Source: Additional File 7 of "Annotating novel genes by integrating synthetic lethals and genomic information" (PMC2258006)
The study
The authors combine synthetic lethality screens in budding yeast (query genes arp1 and jnm1) with other genomic data in a statistical model to pick genes that may act in migration of the mitotic spindle. They then film deletion strains of the picked genes by fluorescence microscopy.

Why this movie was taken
It belongs to the Kar9 localization assay, in which cells are scored as strongly asymmetric, weakly asymmetric or symmetric for Kar9 between the two sides of the spindle. It shows one tvp38Δ (TVP38 deleted) cell in metaphase; a wild-type cell was filmed for comparison. CFP-Tub1 (red) marks tubulin, so microtubules and the spindle; Kar9-YFP (green) marks Kar9, a spindle positioning protein that can be found on spindle pole bodies and astral microtubules. Single merged panel. Each frame is a maximum projection of 5 focal slices 0.4 µm apart; 10 frames, 10 s apart. No scale bar or printed clock.

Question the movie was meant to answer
Where is Kar9 relative to the spindle and its two sides in a metaphase cell lacking TVP38, and does this change over the recording?

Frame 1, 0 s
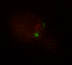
This budding yeast cell is preparing to divide its chromosomes through the neck between mother and bud, so its short metaphase spindle must first be brought to the neck and aligned with it. The spindle lies inside the intact nucleus, and each spindle pole body also sends astral microtubules into the cytoplasm. From other work, Kar9 rides these microtubules through Bim1 and links them to the myosin Myo2, which pulls their plus ends along actin into the bud. Kar9 normally loads mainly on the bud-side pole, usually the older one, so that only one pole is drawn budward. The experiment asks whether that bias survives without Tvp38, a Golgi-associated membrane protein, whose influence on Kar9 would probably be indirect.

Here unassembled CFP-Tub1 fills the large mother and, faintly, the smaller bud, while the spindle is a short bar in the bud-facing side of the mother. It is badly misaligned, lying roughly 75° from the mother–bud axis, with one pole only modestly nearer the neck. Most Kar9 sits in one bright focus beyond that nearer pole, probably on an astral microtubule too dim to see. A curved Kar9 signal with about a quarter of its intensity lies off the opposite pole near the mother cortex. Kar9 is thus on both sides but unequal, suggesting weak asymmetry, though one frame cannot settle the score.

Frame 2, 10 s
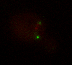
The main Kar9 cluster moves away from the spindle and toward the neck, while the neck-facing spindle pole stays almost where it was. Kar9 is therefore not yet hauling the spindle budward. More likely the astral microtubule it rides has grown or pivoted, carrying its Kar9-loaded plus end toward the bud. A faint Kar9 trail between the pole and the focus supports such a hidden microtubule. The focus has a tighter, brighter core but about the same total signal, so Kar9 has concentrated, perhaps at the tip, with no sign of added Kar9; less blur or a better focal plane would look similar.

On the opposite side, the curved signal near the cortex is gone, and a Kar9 focus about half again as strong as that signal now abuts the far pole. The microtubule there may have shortened or swung inward, bringing Kar9 with it, but a separate pool loading at the pole is also possible. Kar9 remains on both sides and strongest toward the bud, though its lead narrows from about four to one to nearer three to one, so the weakly asymmetric reading still holds.

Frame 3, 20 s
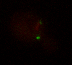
The main Kar9 cluster has nearly stopped advancing and has broadened into an oval, with a dimmer shoulder on the neck and bud side. Kar9 may be starting to spread over the tips of two neighbouring astral microtubules, or part of it may be shifting toward the neck on one swinging tip. A single focus moving while the slices were taken would also look elongated in the projection. The cluster's total signal falls only slightly, so its lower peak brightness is mostly this spreading, and little Kar9 has left.

The spindle stays in the mother, still nearly across the mother–bud axis, and its pole has not followed the cluster. The microtubule link is therefore not producing visible pulling yet. CFP-Tub1 now forms a more continuous bar, more likely through better focus than through spindle growth.

Kar9 remains at the far pole as a dim patch, with a faint wisp pointing away from the spindle, perhaps along an astral microtubule. The far-pole pool thus persists, and the bias stays budward but incomplete.

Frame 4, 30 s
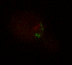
The spindle pivots by roughly 30° inside the mother, passing through the perpendicular to the mother–bud axis. The pole that had faced the neck swings back into the mother, and the opposite pole swings toward the neck by about as much, so the two now lie about equally far from it. Kar9's budward bias has therefore not produced alignment. The pivot could come from an astral microtubule pushing on the cortex, or from budward pulling on the opposite pole.

The main Kar9 cluster draws back toward the spindle by about a third of a spindle length, falls to about half its peak brightness and opens into two distinct lobes; its total drops only by about a tenth. The lobes strengthen the idea of two microtubule tips, though Kar9 spread along one bent microtubule remains possible. At the other pole, Kar9 strengthens and extends into a broken line of foci running toward the neck, probably along an astral microtubule that has grown or swung budward. This fits Kar9-dependent pulling on that pole, but no force is seen directly. A very faint haze continues toward the main cluster, so the earlier assignment of that whole cluster to one pole is now less secure. Kar9 is more evenly shared than before, with the main cluster holding just under twice the other pool.

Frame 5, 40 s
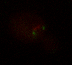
The main Kar9 pool retreats from the neck and ends close to the spindle pole that swung back into the mother. Its two lobes are replaced by one smaller focus with a short tail pointing budward, and its total signal falls by nearly a third. The microtubule carrying it has probably shortened or pivoted, and some Kar9 may have been released as its tip shrank. The other pool loses a similar fraction, so part of the drop may be signal leaving the imaged slices. The return supports the earlier assignment of most of the cluster to that pole.

At the opposite pole, the broken line of Kar9 is replaced by one compact focus, clear of the CFP-Tub1 bar and near the mother cortex. It probably marks an astral microtubule tip rather than the pole itself. It now lies about as near the neck as the main focus, so neither side is clearly the bud-directed one. The haze joining the two pools is no longer visible.

The Kar9 asymmetry stays low. The two foci differ little in peak brightness, but the main pool still holds nearly twice the Kar9 overall, so the pattern is weak asymmetry rather than true symmetry. Neither focus is in the bud. The spindle remains strongly misaligned, consistent with little effective budward pull.

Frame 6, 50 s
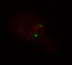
Kar9's budward bias begins to recover, so the low asymmetry at 30–40 s is not deepening into a symmetric pattern. The main Kar9 focus moves away from its spindle pole toward the neck by a bit under half a spindle length, becoming rounder and sharper. Its peak rises by about half while its total signal hardly changes. Its astral microtubule has probably regrown or swung budward, with Kar9 concentrated again at the tip, though better focus would look similar. A very faint CFP-Tub1 trace between pole and focus fits such a microtubule but is close to noise.

On the other side, the Kar9 focus near the cortex is replaced by one of about the same brightness touching the far pole. The microtubule there has probably shortened, bringing its Kar9-loaded tip back to the pole. Tilting in depth or a separate pool at the pole could look the same.

The spindle stays nearly across the mother–bud axis, so the renewed bias has not yet produced visible pulling. Kar9 on both sides, unequal by more than two to one, again fits weak asymmetry.

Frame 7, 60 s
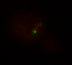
The Kar9-rich astral microtubule has probably shortened almost fully, since the main Kar9 focus travels back from the neck by about half a spindle length and now abuts its spindle pole. A pivot in depth could foreshorten it similarly. If the tip had been held by Myo2 or the cortex, shortening should mainly have drawn the pole outward. Instead the tip covers most of the distance, so any anchorage was weak or lost. The focus keeps a bright core and loses no signal, unlike in the 40 s retreat, so Kar9 apparently remained on the shrinking tip or reached the pole without loss. Other work finds that Kar9 assemblies persist on shrinking as well as growing microtubule ends (PMC9859758). A dim shoulder now extends from the core into the mother interior, perhaps Kar9 on a second short microtubule.

The spindle pivots back by nearly 20°, bringing this pole slightly closer to the neck and carrying the other one away, which undoes much of the 30–40 s swing. A brief budward pull could do this, but so could free rotation of the nucleus, and the spindle still lies nearly perpendicular to the mother–bud axis.

At the far pole, Kar9 weakens into a dim streak across the spindle end. The bias therefore sharpens to more than five to one even as the main pool leaves the neck, moving toward strong asymmetry.

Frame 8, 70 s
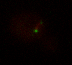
Kar9's strong one-sidedness holds, at about five to one, with both pools still at the two ends of the spindle. The main Kar9 focus stays against its pole, slightly broader, so its microtubule has not visibly regrown toward the neck. At the far pole, the dim streak gathers into a small, somewhat brighter focus with a faint extension away from the spindle, perhaps along a short astral microtubule. A distinct second pool therefore persists, and the sharpening seen at 60 s goes no further.

Both Kar9 pools shift slightly in the direction of the far pole. The CFP-Tub1 bar moves by no more than about a tenth of its length once the cell's own small displacement is allowed for. This is close to the uncertainty of the measurement, so it may be no more than nuclear jitter and does not show pulling from either side. The pole with most Kar9 gets no closer to the neck, and the spindle keeps its near-perpendicular tilt. Kar9 concentrated on one pole is thus not enough here to draw that pole budward.

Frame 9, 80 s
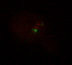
The pole holding most Kar9 now seems to carry more than one short astral microtubule. Its bright focus stays against the spindle end, but Kar9 also extends in two dim arms. One runs into the mother interior, away from the neck, where a dim shoulder was already present at 60 s; a fainter one points roughly away from the spindle. Kar9 has probably spread onto splayed microtubules, although motion between slices could mimic the arms. Neither arm reaches the neck, so this pole still lacks a productive budward link.

On the other side, Kar9 dims a little and separates from the CFP-Tub1 bar, lying nearer the cortex as a small bent patch, probably on an astral microtubule beyond the pole. The CFP-Tub1 bar splits into two patches without becoming clearly shorter. Kinetochore microtubules clustered toward each pole, or noise in a dim signal, explain this more easily than breakage.

Kar9 still favours one pole by about five to one, with a weak pool opposite, while the spindle remains nearly across the mother–bud axis.

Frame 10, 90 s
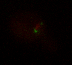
Kar9 at its dominant pole rearranges from splayed arms into a short arc capping the spindle end, with its brightest part slightly farther from the spindle. The astral microtubules there have probably shortened or swung in close to the nuclear envelope, though one short bent microtubule would look similar. The lower peak brightness is mostly this spreading, since the total falls by only about 15%. No Kar9 clearly reaches toward the neck.

On the other side, Kar9 gathers from a bent patch into a compact, slightly brighter focus nearer the spindle but still beyond its end, probably on a short astral microtubule. CFP-Tub1 forms a continuous bar again, which argues against spindle breakage at 80 s.

Over the recording, Kar9 occupies both sides in every frame, always unequally, from just under two to one at 30–40 s to about five to one at 60–80 s, so weak asymmetry fits best. The spindle ends in the mother, nearly across the mother–bud axis. In the companion wild-type recording, Kar9 stays on the bud-directed side of each of three metaphase spindles with no comparable second pool. The tvp38Δ cell therefore differs in the expected direction, but one cell cannot show that losing Tvp38 is the cause.

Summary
This yeast cell must align its metaphase spindle with the mother–bud axis before separating its chromosomes. From other work, Kar9 does this by linking astral microtubules, through Bim1, to Myo2 moving budward on actin, normally with most Kar9 on the bud-side pole. Here Kar9 was on both sides of the spindle in every frame, with one dominant pool. That pool moved toward the neck (0–20 s), split into lobes (30 s), then retreated and lost about a third of its signal (40 s). It moved neckward again (50 s), returned to its pole (60 s), and stayed there, spreading into arms (80 s) and then an arc (90 s). The smaller pool alternated between the far pole and the nearby cortex, and at 30 s reached toward the neck. Astral microtubules growing, shrinking and pivoting probably moved Kar9, but they were mostly too dim to see. The spindle lay nearly across the mother–bud axis from the start. It pivoted by roughly 30° through the perpendicular (30 s), turned mostly back (60–70 s), and never left the mother or aligned.

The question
The movie largely answers where Kar9 is in this cell. Kar9 sits mainly beyond or against one spindle pole, with a weaker pool at or beyond the other in all ten frames. The main pool lies toward the neck at 0–20 s and 50 s, and abuts its pole from 60 s on. The distribution does change: the main pool holds roughly four times the other at the start, just under twice at 30–40 s, and about five times at 60–80 s. Weak asymmetry fits best overall. In the companion wild-type movie, Kar9 stays on the bud-directed side of three metaphase spindles, with no comparable second pool. Projection, focus changes and dim microtubules leave uncertain how much Kar9 is on the poles and how much on microtubules. One mutant cell agrees with a loss of asymmetry but cannot show that losing TVP38 causes it.

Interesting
1. Kar9 made two excursions toward the neck without its pole following, and its strongest bias (60–80 s) came with no better alignment. The microtubule tip may not have been stably captured by Myo2 or the bud cortex. Other work finds that stable alignment goes with Kar9 residing in the bud, regardless of whether Kar9 is asymmetric (PMC7895971), and no Kar9 focus entered the bud here. I am fairly confident of the movements, but not of the cause. Brighter microtubule and Myo2 markers, filmed every 1–2 s in many wild-type and tvp38Δ cells, would test it.

2. Kar9 returned by roughly half a spindle length between 50 and 60 s with no loss of signal. If the spindle is a typical 1.5–2 µm, that is about 5 µm/min; taking the mother as about 5 µm wide gives nearer 4. Published shrinkage of bud-directed microtubules is 2.0 ± 1.4 µm/min (PMC6754230), so pivoting may contribute. Kar9 is known to persist on shrinking ends (PMC9859758). Confidence is low without a scale bar. Calibrated, rapid 3D imaging with Bim1 could separate these.

3. At 30 s the spindle pivoted while Kar9 on the smaller side strengthened and stretched toward the neck, and the pole on that side swung toward the neck. Competing budward pulls on both poles, as expected if Kar9 loads on both, could explain this; free rotation of the nucleus could too. Confidence in the mechanism is low. Comparing pivots in wild-type, tvp38Δ and tvp38Δ kar9Δ cells, and after brief nocodazole treatment, would distinguish them.

